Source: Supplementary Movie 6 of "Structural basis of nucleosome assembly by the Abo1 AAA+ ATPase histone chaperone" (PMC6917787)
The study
The authors use biochemistry, single-molecule imaging, cryo-EM and high-speed atomic force microscopy (HS-AFM) to study Abo1, the fission yeast (Schizosaccharomyces pombe) member of the ATAD2 family of histone chaperones. Abo1 is an AAA+ ATPase, a family of ring-shaped motors built from several subunits that use ATP.

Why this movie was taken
It is the second of two example HS-AFM movies of Abo1 in the presence of ATP (2 mM in the text), taken to follow single molecules in real time. There are no cells: purified recombinant wild-type Abo1 (expressed in insect cells, without its acidic N-terminus) is adsorbed on APTES-treated mica and scanned in buffer at room temperature in tapping mode. No histones or DNA are mentioned as added. There is no fluorescent label; the colour is taken to show surface height, brighter being higher and black the mica (no colour key is given). Single panel. Related snapshots were taken at 5 frames per second; the rate of this file is not stated separately. No clock or scale bar is seen in the frames supplied.

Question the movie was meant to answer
Does the shape of a single Abo1 molecule change over time in the presence of ATP, and if so, how and where in the molecule?

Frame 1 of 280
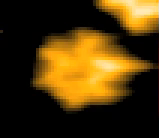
Abo1 is a histone chaperone built like other AAA+ motors. In this family, subunits, typically six, assemble into a ring around a central pore, with ATP bound at the interfaces between neighbours. Binding and hydrolysis there shift subunits relative to one another, and pore loops commonly use that motion to grip a substrate. ATAD2-family proteins also carry a bromodomain, which in Abo1 probably sits on one face of the ring and helps engage histones. Here the purified ring lies on mica with ATP but no histone mentioned as added, so the experiment asks whether nucleotide alone makes one molecule change shape, and whether all subunits move or only some.

At the start, one Abo1 particle lies fully in view, probably a ring seen face-on: its outline is lobed, as expected of a multi-subunit assembly, and a shallow dip near the middle is probably the pore, too narrow for the tip to probe fully. The ring is already uneven, with one side standing highest and tapering into a thin projection. That could be a raised subunit or flexible domain, or partly tip drag. A neighbouring, partly cropped particle stands at least as high. One frame cannot reveal nucleotide state or motion; this asymmetry is the baseline.

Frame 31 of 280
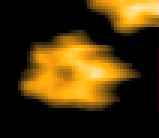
Abo1 holds together as a closed ring, but one of its lobes disappears. The lobe across the ring from the subunit nearest the neighbour stands out for the first 24 scans, is gone in the next, and is still missing now after seven scans, leaving a nearly straight edge. The other lobes keep their reach, so the change is local. The subunit there has probably dropped or tilted: in published HS-AFM of Abo1, such "disappearing blades" were read as large height differences between subunits at the seam of an asymmetric ring [PMC10539301]. A push from the tip remains possible.

Heights fluctuate too. The same side usually stands highest, but it flattens early, recovers, shares its height with its neighbours, briefly yields to the subunit nearest the neighbouring particle, and is a distinct peak again now. The central dip recurs and is deeper and rounder than at the start, which supports its reading as the pore; its depth shows no steady trend. The thin projection now looks more like tip drag, since similar streaks run parallel to it along the scan lines.

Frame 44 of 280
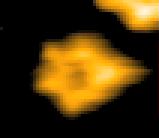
Abo1 restores its missing lobe. The straight edge on the rim facing away from the neighbour lasts two more scans, begins to bulge in the next, and is a sharp lobe again by the one after. It was absent for about nine scans in all, so this was a reversible drop or tilt of one subunit and not its loss. As the lobe returns, the ragged side next to it draws in, so adjoining parts of the ring probably shift together.

The tall side makes a separate, briefer excursion later: it sinks nearly level with its neighbours in one scan and stands up again in the next. The neighbouring particle keeps its high peak during the dip, so a general change in tip force or height scale is unlikely. The projection shortens and blunts with the drop, further supporting tip drag behind a tall feature. The pore looks widest when that side is low, though a lower rim would also let the tip reach in more easily. Lobe recovery is what ATP turnover could produce, but thermal flexing could look the same.

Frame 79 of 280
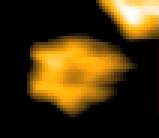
Abo1 loses the same lobe a second time and gets it back, while height moves across the ring. The lobe facing away from the neighbour stays sharp for the first scans, then flattens as the outline turns ragged and stays missing for about fifteen scans. It reappears from one scan to the next and is still out now. The ragged side beside it does the opposite, filling out while the lobe is missing and drawing in when it returns, as in the earlier episode. Two adjoining subunits may therefore exchange a raised or extended state, although drag of the tip on that side could exaggerate it.

The tall side that dominated earlier loses its lead before the lobe flattens. High positions then lie mostly across the pore, on the subunit farthest from the neighbour and on the next one round, which leads now. The tall side is thus not a fixed feature. Streaks in the unsettled scans mean either fast motion or unstable tip contact. The neighbour grows taller meanwhile, which argues against a general loss of height signal. The repeated local collapse fits symmetry breaking in one part of the ring better than rigid rocking.

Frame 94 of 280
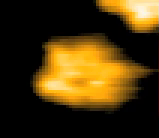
Abo1 breaks its symmetry more strongly, with two lobes on opposite sides of the ring missing together. The lobe facing away from the neighbour wavers, then disappears for the third time and stays missing to the end of this stretch. The ragged side beside it fills out again. Several scans later the lobe nearest the neighbour also flattens for five scans, so the ring looks drawn out along one axis; it is partly back now. Two opposed subunits can therefore be down together, and rocking of a rigid ring would not lower both. A force from the tip could still contribute.

Height stays mostly on the subunit farthest from the neighbour, shared with the next one round, which leads in a few scans. This pair holds it for most of this stretch, a longer dwell than the single-scan dips seen before. The pore is split into two dips early on, by a flexible domain or by motion during the scan, and is a shallow slit now, with streaks beside it suggesting fast motion or unstable contact. Irregular ATP-driven changes would fit, but nucleotide state is not visible.

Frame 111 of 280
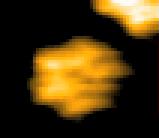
Abo1 recovers both missing lobes, then loses and regains a third within one scan. The lobe nearest the neighbour is out again a few scans in. The lobe facing away from it follows later, after about 22 scans missing, its longest absence so far, and the ragged side draws in once more as it returns. Shortly before the end, the lobe of the subunit farthest from the neighbour vanishes for a single scan and is back in the next. Collapse is thus not confined to one subunit, and its duration varies widely, which fits poorly with steady stepping around the ring.

The dwell of height also ends. The farthest subunit leads at first, peaks then appear near the neighbour and briefly on the returning lobe, and now the farthest subunit and the next one round stand highest. Loosely coordinated ATP turnover would fit, but so would thermal flexing. The neighbour stays tall throughout, which argues against a general loss of height signal. The pore recovers from its slit but is now shallow and skewed. A bright line crossing the pore in one scan was probably unstable tip contact.

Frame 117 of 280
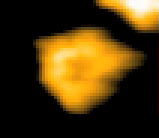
Abo1 abruptly reshapes one part of its ring: the subunit farthest from the neighbouring particle rises to become the highest point, then loses its outward lobe by the next scan. The ring first levels out into a star-like outline with several distinct lobes and a clear pore. The two adjoining subunits that were tallest then rise again, joined by a ridge, before height concentrates on the far one. When its lobe disappears, the adjacent subunit becomes the peak, and the rim between the remaining lobes runs almost straight.

The lobe is still missing now, in a second scan, yet a continuous rim surrounds a shallow pore. Because this lobe and another have already vanished and come back, a drop or inward tilt of the subunit is more likely than its loss. The linked rise and collapse would fit an ATP-driven switch in one subunit, with height passing to the next, but thermal flexing or a push from the tip could do the same. The other particle remains tall, arguing against a general loss of height signal.

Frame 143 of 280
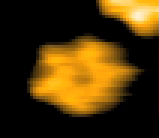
Abo1 recovers the lobe that had collapsed. The subunit farthest from the neighbouring particle stays without it for two more scans, shows a stump in the next projecting from the lower part of its edge, and has a full lobe in the one after, which then stays out. The collapse lasted about four scans, much shorter than the long absences of the lobe next to it, so the time a subunit spends down is not fixed. A reversible drop or tilt of the subunit explains this best.

That subunit and the adjoining one hold most of the height until late in this stretch. The adjoining subunit is usually the peak, as it was when the lobe collapsed, and a ridge beside the pore links the two. Both then sink, rise once more for a scan, and leave the ring nearly level. At the end the lobe next to the far subunit, the one that vanished repeatedly before, is blunt again.

Sustained asymmetry followed by levelling could reflect a pause in ATP turnover and then release, though thermal flexing could look the same. The neighbour's peak dips briefly as the ring levels, so part of that drop may be a general change in measured height. Streaks make the ragged side less reliable.

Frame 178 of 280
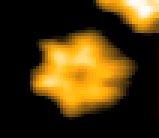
Abo1 keeps all its lobes out through most of this stretch, its longest intact phase so far, while height wanders between halves of the ring. Modest peaks return on the subunit farthest from the neighbour and on the adjoining one. About a third of the way through, the opposite half, including the side that was tall at the start, leads in several scans. Height then returns to the first half, and now the far subunit, the adjoining one and the subunit nearest the neighbour stand high together while the opposite half is low. Several subunits could share a similar nucleotide-dependent tilt, but rocking of the whole ring on mica would also lift one half and then the other.

Changes in height therefore need not involve a lost lobe; the two may be different motions. Bright streaks accompany the swing to the opposite half, so unstable tip contact contributes there. The neighbour is also taller again, so some of the overall rise may be a general height change.

The formerly ragged side now resolves into two lobes separated by a groove, giving six around the rim and matching the hexamer known for Abo1 [PMC7289582]. The pore persists, broadening and then becoming compact and rounded.

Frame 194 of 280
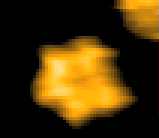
Abo1 breaks up the three-subunit plateau and loses lobes in several places in turn. The lobe between the far and opposite subunits flattens for two scans under streaks while the opposite subunit peaks. Next, the lobes of the far subunit and the former leader merge for two scans into one point between them, with a bright surge over that side that hides the pore. The former leader's lobe then separates again, but the far subunit's is missing for two scans before it returns. These quick exchanges suggest adjoining subunits dropping and rising in succession, though the streaks make unstable tip contact a likely part of the surge.

A longer-lasting change follows. The lobe that carried the tall side at the start shrinks, leaving a straight edge between the subunit nearest the neighbour and the opposite subunit, so the ring now shows five lobes. Height meanwhile crosses the pore and back, ending on the former leader and the far subunit. This alternation strengthens the case for whole-ring rocking on mica, but rocking does not explain the missing lobes. The pore is now a shallow slit. The neighbour retreats over the same scans and ends low without a matching drop in Abo1, which argues against a general height change.

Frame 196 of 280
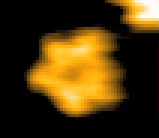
Abo1 lowers its far subunit while height builds on either side of it, so the ring changes shape rather than only tilting. Over three successive scans, the paired peaks on the former leader and far subunit first become a ridge curving round the pore to the next lobe. That ridge then breaks. One peak ends on the rim between the former leader and the subunit nearest the neighbour, the other across the pore on the lobe between the far and opposite subunits. A rigid ring rocking on mica should raise one side and lower the other, so two separated peaks weaken the rocking explanation I favoured last time. Separate subunit motions during ATP turnover fit better, though thermal flexing remains possible.

The far subunit's blunt lobe also narrows and reaches outward as its height falls, which probably reflects outward tilting. The pore opens from a slit into a broader, deeper dip, partly because the lower rim admits the tip. The neighbour brightens sharply without a matching overall rise in Abo1.

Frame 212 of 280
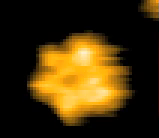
Abo1 remains a five-lobed ring through this stretch: the lobe that carried the tall side at the start stays retracted, and a nearly straight edge joins the subunit nearest the neighbour to the opposite one. It has now been missing for more than twenty scans. A subunit held low there would fit the long-lived asymmetric state that other lobes entered earlier, though fresh streaks on that side make its edge less certain.

The five visible subunits still change height. The far subunit recovers first, with the lobe between it and the opposite subunit. Height then spreads through five adjoining positions, so raised states need not be confined to one half. In between, it concentrates on the former leader and the subunit nearest the neighbour. Now the near-side and opposite subunits stand highest while the far one is low. No fixed order is visible.

The pore shifts away from the raised subunits: toward the straight edge when the far half is tall, and back toward the far half now. Raised subunits may lean inward over it, as ATP-driven tilting could produce, though thermal flexing or changed tip access could too.

The neighbour shrinks abruptly and retreats while Abo1 stays put, so it has moved or partly detached and is a poorer height control.

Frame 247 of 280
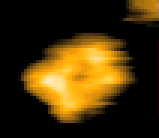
Abo1 undergoes its strongest distortion so far and settles into a different closed outline. Height first surges on the former leader and far subunit while the side nearest the neighbour sinks. The imaged ring then shifts away from the neighbour by about a sixth of its width, with the opposite half high. In four following scans the side that was tall at the start becomes the highest part of the particle, and its missing lobe is out again. Next the former leader's side bulges outward under bright streaks, the rim nearest the neighbour flattens away, and the pore almost vanishes. A large subunit swing, partial lifting of the ring from mica or a push from the tip are all possible; displacement of the whole particle makes the last two more likely.

The ring recovers within about five scans of its greatest elongation, though the near side is low and streaked at first. The far subunit and the lobe beside it then carry most of the height, the far one leading in nearly all the last eight scans. The outline is not the earlier one: the opposite subunit's lobe no longer stands out, and the former leader's corner has become blunt. Those subunits may have dropped, or the ring may have turned or resettled, in which case the identities are less certain. The neighbour persists only as a low fragment.

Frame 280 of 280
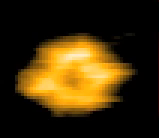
Abo1 ends its run with the ring closed but one more lobe lost. The far subunit and the lobe beside it stay high and well extended for the first half of this stretch. Then that lobe, the one that vanished and returned earlier, sinks and shortens by about a sixth from one scan to the next, and it does not come back in the remaining scans. The far subunit hardly moves as this happens and keeps its lead for several more scans, so the drop is local and not a tilt of the whole ring. The former leader's corner and the opposite subunit's lobe remain blunt, so fewer than six lobes can be told apart.

Late on, height rises near the neighbour-facing subunit and on the side that was tall at the start, while the far subunit weakens, leaving separate high positions around a clear pore. Separated peaks again argue against rigid rocking alone. Across the movie, shape changes lie mainly in lobe extension and subunit height, without a clear order. Irregular ATP-driven changes would fit, but this movie alone cannot separate them from thermal flexing or tip force.

The neighbour is reduced to a few streaks in the last scans and then absent, so it has probably moved or detached.

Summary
Abo1 is a ring-shaped AAA+ motor, known to be a hexamer with or without ATP [PMC7289582], with a bromodomain ring stacked on two ATPase rings [PMC10539301]; which face is up here is not known. One Abo1 particle stays closed in nearly every scan from frame 1 to 280. The file's rate is not stated, so times are frame numbers.

The main change is that single lobes vanish and return. The lobe facing away from the neighbour is missing at 25–33, 56–70 and 82–103. The lobe nearest the neighbour joins it at 89–93. The far subunit's lobe goes at 109 for one scan and at 116–119. All six lobes are out through most of 144–178. Further brief losses follow at 180–187, and from about 190 to 213 the side that was tall at the start has no lobe. Between 213 and 229 the whole particle is distorted and shifted, under streaks, and settles with two corners blunted. The lobe facing away from the neighbour drops again at 264 and stays down.

Height also moves: one side leads until about 50, the former leader holds it at 116–137, and the far subunit leads for most of 240–277.

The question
Yes: a single Abo1 molecule changes shape repeatedly with ATP present, mainly by local loss and recovery of individual lobes, together with changes in subunit height and pore outline. Different lobes are affected in no fixed order, for one scan to more than twenty. Opposed lobes missing together (89–93) and separated peaks (196, 280) argue against rigid rocking alone.

This movie does not show the cause. In the study's companion movie of the Walker B mutant in ATP, one lobe vanishes at frame 36 of 90 and never returns, and such breaks were reported irreversible in all Abo1 Walker B observations [PMC10539301]. Recovery therefore probably needs ATP hydrolysis. Tip force and streaks still complicate single events, above all at 184–185 and 213–229.

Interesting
First, lobes vanish and return. The likely cause is a subunit sitting at a different height at the seam of an asymmetric ring, as published HS-AFM work reads it [PMC10539301]. I am fairly sure of the reversibility, but less sure whether the AAA+ domains or the bromodomain carry the lobe. Deleting or tagging the bromodomain would test this.

Second, the order is irregular but not even: four of the lasting losses hit the same lobe. Random ring opening, reported for Abo1, suggests stochastic hydrolysis [PMC7289582], yet one site here may be predisposed by its contact with mica. My confidence is moderate, with one molecule. Counting losses per lobe in many molecules at several tip forces would test it.

Third, up to about frame 130 this lobe and the ragged side next to it alternate, one extended while the other is drawn in. Adjoining subunits might exchange states across their shared ATP site. My confidence is low, since drag along the scan lines distorts that side. Rotating the scan direction, or scanning with ADP or a slowly hydrolysed ATP analogue, would help.

